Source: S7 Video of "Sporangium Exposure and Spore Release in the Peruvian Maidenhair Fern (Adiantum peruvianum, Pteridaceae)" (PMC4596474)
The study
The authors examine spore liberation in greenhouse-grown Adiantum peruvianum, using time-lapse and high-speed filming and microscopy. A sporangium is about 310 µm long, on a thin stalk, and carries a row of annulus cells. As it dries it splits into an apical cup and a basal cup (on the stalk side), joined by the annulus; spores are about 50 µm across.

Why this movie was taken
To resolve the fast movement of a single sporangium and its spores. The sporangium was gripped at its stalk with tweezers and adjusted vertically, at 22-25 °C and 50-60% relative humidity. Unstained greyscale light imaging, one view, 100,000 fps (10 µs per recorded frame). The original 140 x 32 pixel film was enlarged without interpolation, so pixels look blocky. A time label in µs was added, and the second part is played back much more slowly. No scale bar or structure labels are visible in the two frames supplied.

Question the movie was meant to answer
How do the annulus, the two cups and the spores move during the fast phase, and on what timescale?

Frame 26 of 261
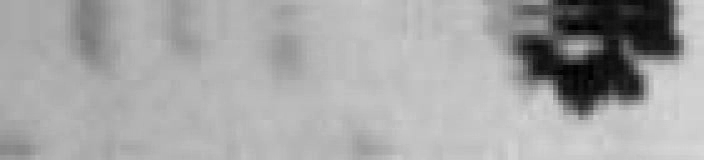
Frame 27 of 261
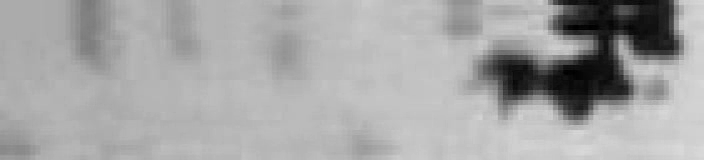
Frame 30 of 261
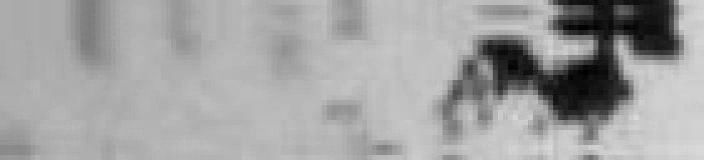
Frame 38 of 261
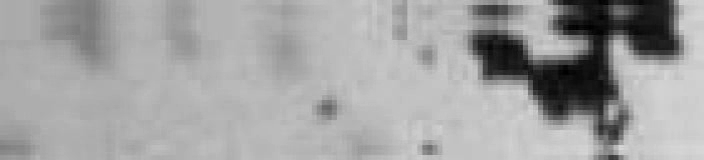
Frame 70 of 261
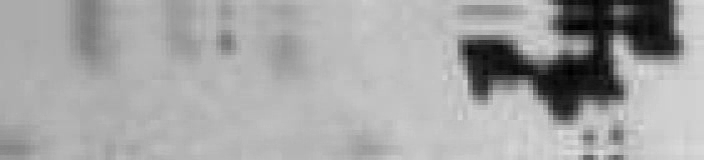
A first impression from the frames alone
The closing stroke is several times too fast to be the first half-swing of the later ringing. Seen: the cup completes its loaded closing stroke in about 30-40 µs. After the spores are gone, it takes about 300 µs between successive forward extremes (about frames 28-29 and 58-60). Established: a simple spring released from its bent position reaches the far extreme in half a period, and losing mass should speed it up. A 300 µs period would predict about 150 µs for the first stroke, or longer when loaded. Inference: the ringing is not the launching spring in the same state. The annulus may have softened or changed rest shape once its cells held vapour, the ringing may be flexing of the stalk or basal cup, or the first stroke may stop early because water in the annulus walls acts as a brake. The summary calls it one damped spring and does not address the mismatch.

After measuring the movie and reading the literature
Fern catapult seems to ring at two speeds
The fern's spore-throwing stroke looks too fast for the slow wobble that follows, probably because two movements overlap: in the two capsules filmed fast enough and tested, the throwing arm briefly flexes every 40-50 microseconds while the whole capsule rocks several times more slowly, most likely on its stalk.

What is missing comes first. No stalk was clamped, no stiffness or spore load measured, and the fast mode was not tested in S11. Cause is therefore inferred.

A fern sporangium throws its spores when its bent annulus snaps back. The first reader saw that the stroke takes 30-40 µs while the later ringing takes about 300 µs, too slow for the same spring. Both numbers hold in this sporangium: closing takes about 30 µs and the later extremes lie 300-320 µs apart in a real cycle.

Missed was a fast oscillation in the rebound, the result the reader named as a refutation. After the stroke the annulus neck reverses at frames 28, 31, 33 and 35. Two-mode fits give 42-44 µs, fading within 100 µs. In S8 the annulus beam reverses about every 25 µs at first, a period near 50 µs. So it was seen in 2 of 2 sporangia tested, but only S7 is strongly supported by fitting: in S8 a second mode made the position fits worse and improved the angle fit by 5 BIC units. Jitter is 5-12 times smaller in quiet periods, but those also lack passing spores. Half the fast period, 21-25 µs, is near the 30 µs stroke of a spore-laden cup, so softening need not be invoked; that spore mass fills the gap is untested.

The slow ringing occurs in 5 of 6 sporangia: S7 and S8, S9 (about 425 µs), S10 (about 430 µs) and S11 (about 250 µs). In S7 stalk, basal cup and apical cup reverse together near frame 58. In S6, where no free stalk is visible, there is one small bounce, then creep. I infer rocking on the stalk. Evidence against pure rigid rocking: cup and stalk correlate only 0.52, their next turning points differ by about 60 µs, and the cup turns less than the basal cup.

So the reader's claim that the ringing is not the launching spring is supported through its stalk option; softening is unsupported but not excluded; braking may add damping.

The nearest paper I opened is the source, PMC4596474. It already reports that recoil makes the sporangium and often the stalk bounce, depending on stalk slenderness, and cites water pressure as stopping the stroke. Fig 7B stops at 70 µs. Left as possibly new are the two rates. PMC4759797 could not be opened and may already contain the fast oscillation.

Further weak points: four or five samples per fast cycle, corrupted top sensor rows, clinging spores, and two-mode fits that do not recover the slow period.

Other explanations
Annulus softened or changed rest shape after cavitation, so the same spring now rings slowly: about 10%. Against: a fast oscillation follows the stroke at near the expected rate in 2 of 2, and stalk and basal cup join the slow motion. For: cup and basal rotations are unequal in S7's slow swing, so some slow annulus flexing is possible.

Wall-water (poroelastic) braking alone ends the stroke: about 8% as the whole answer. It may set the stopping angle and the damping (the source paper cites it), but alone would not give the S7 reversals at frames 28, 31, 33, 35.

Fast reversals are not annulus flexing but spores leaving, the flying fragment in S8, or a sensor artefact: about 10%. For: about 4 frames per cycle in both movies; spores and a fragment are beside the neck at that time; weak S8 fits. Against: calm before release and late (S8 second difference 0.73 and 0.77 degrees against 8.91), although those quiet periods also lack passing spores, so they exclude a standing sensor rhythm but not spore interference.

One damped spring for everything: about 2%; single-mode fits of the S7 cup angle are far worse (rms 1.7-2.9 against 0.42 degrees).

Slow motion only drift: rejected; several reversals in S8, S9, S10.

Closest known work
PMC4596474 (opened): nearest known. Same movies, and the same qualitative cause (recoil makes sporangium and stalk bounce after a 40 µs step). Left as possibly new: the two measured rates and the fast reversals in S7 and S8.
PMC4759797 (Llorens et al. 2016): tried, not in the open collection, so unread; the likeliest place for annulus oscillation to be modelled already.
Noblin et al. 2012 (Polypodium): not opened; known through the source paper's paraphrase, fast partial closure in 10 µs then poroelastic stop. I recall fast damped oscillations there, an untested lead.
PMC12407044 (passages): review; ejection speeds and a Llorens citation only.
PMC8150269 (passages): nothing on sporangia found.

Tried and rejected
Frame-difference signals alone: mixed with moving spores. Single-mode fits: wrong or unstable periods. Slow period from two-mode fits: unstable in S7 (392-781 µs), replaced by turning points. First S8 top-edge tracker: lost the beam behind a flying fragment, replaced by continuity tracking. S8 second mode: BIC worse for both positions, better by only 5 for angle; S8 single-mode slow fits gave 254-286 µs. S7 principal-axis cup angle: unusable because of spores and corrupted top rows. Early S7 registration (frames 29-45) has errors of 0.1-0.19, two to four times the later ones, so the fast cup-angle fit is less secure than its BIC suggests. Not done: fast-mode test in S11; rigid-body registration in S8. Literature searches found no other open paper on sporangium ringing.

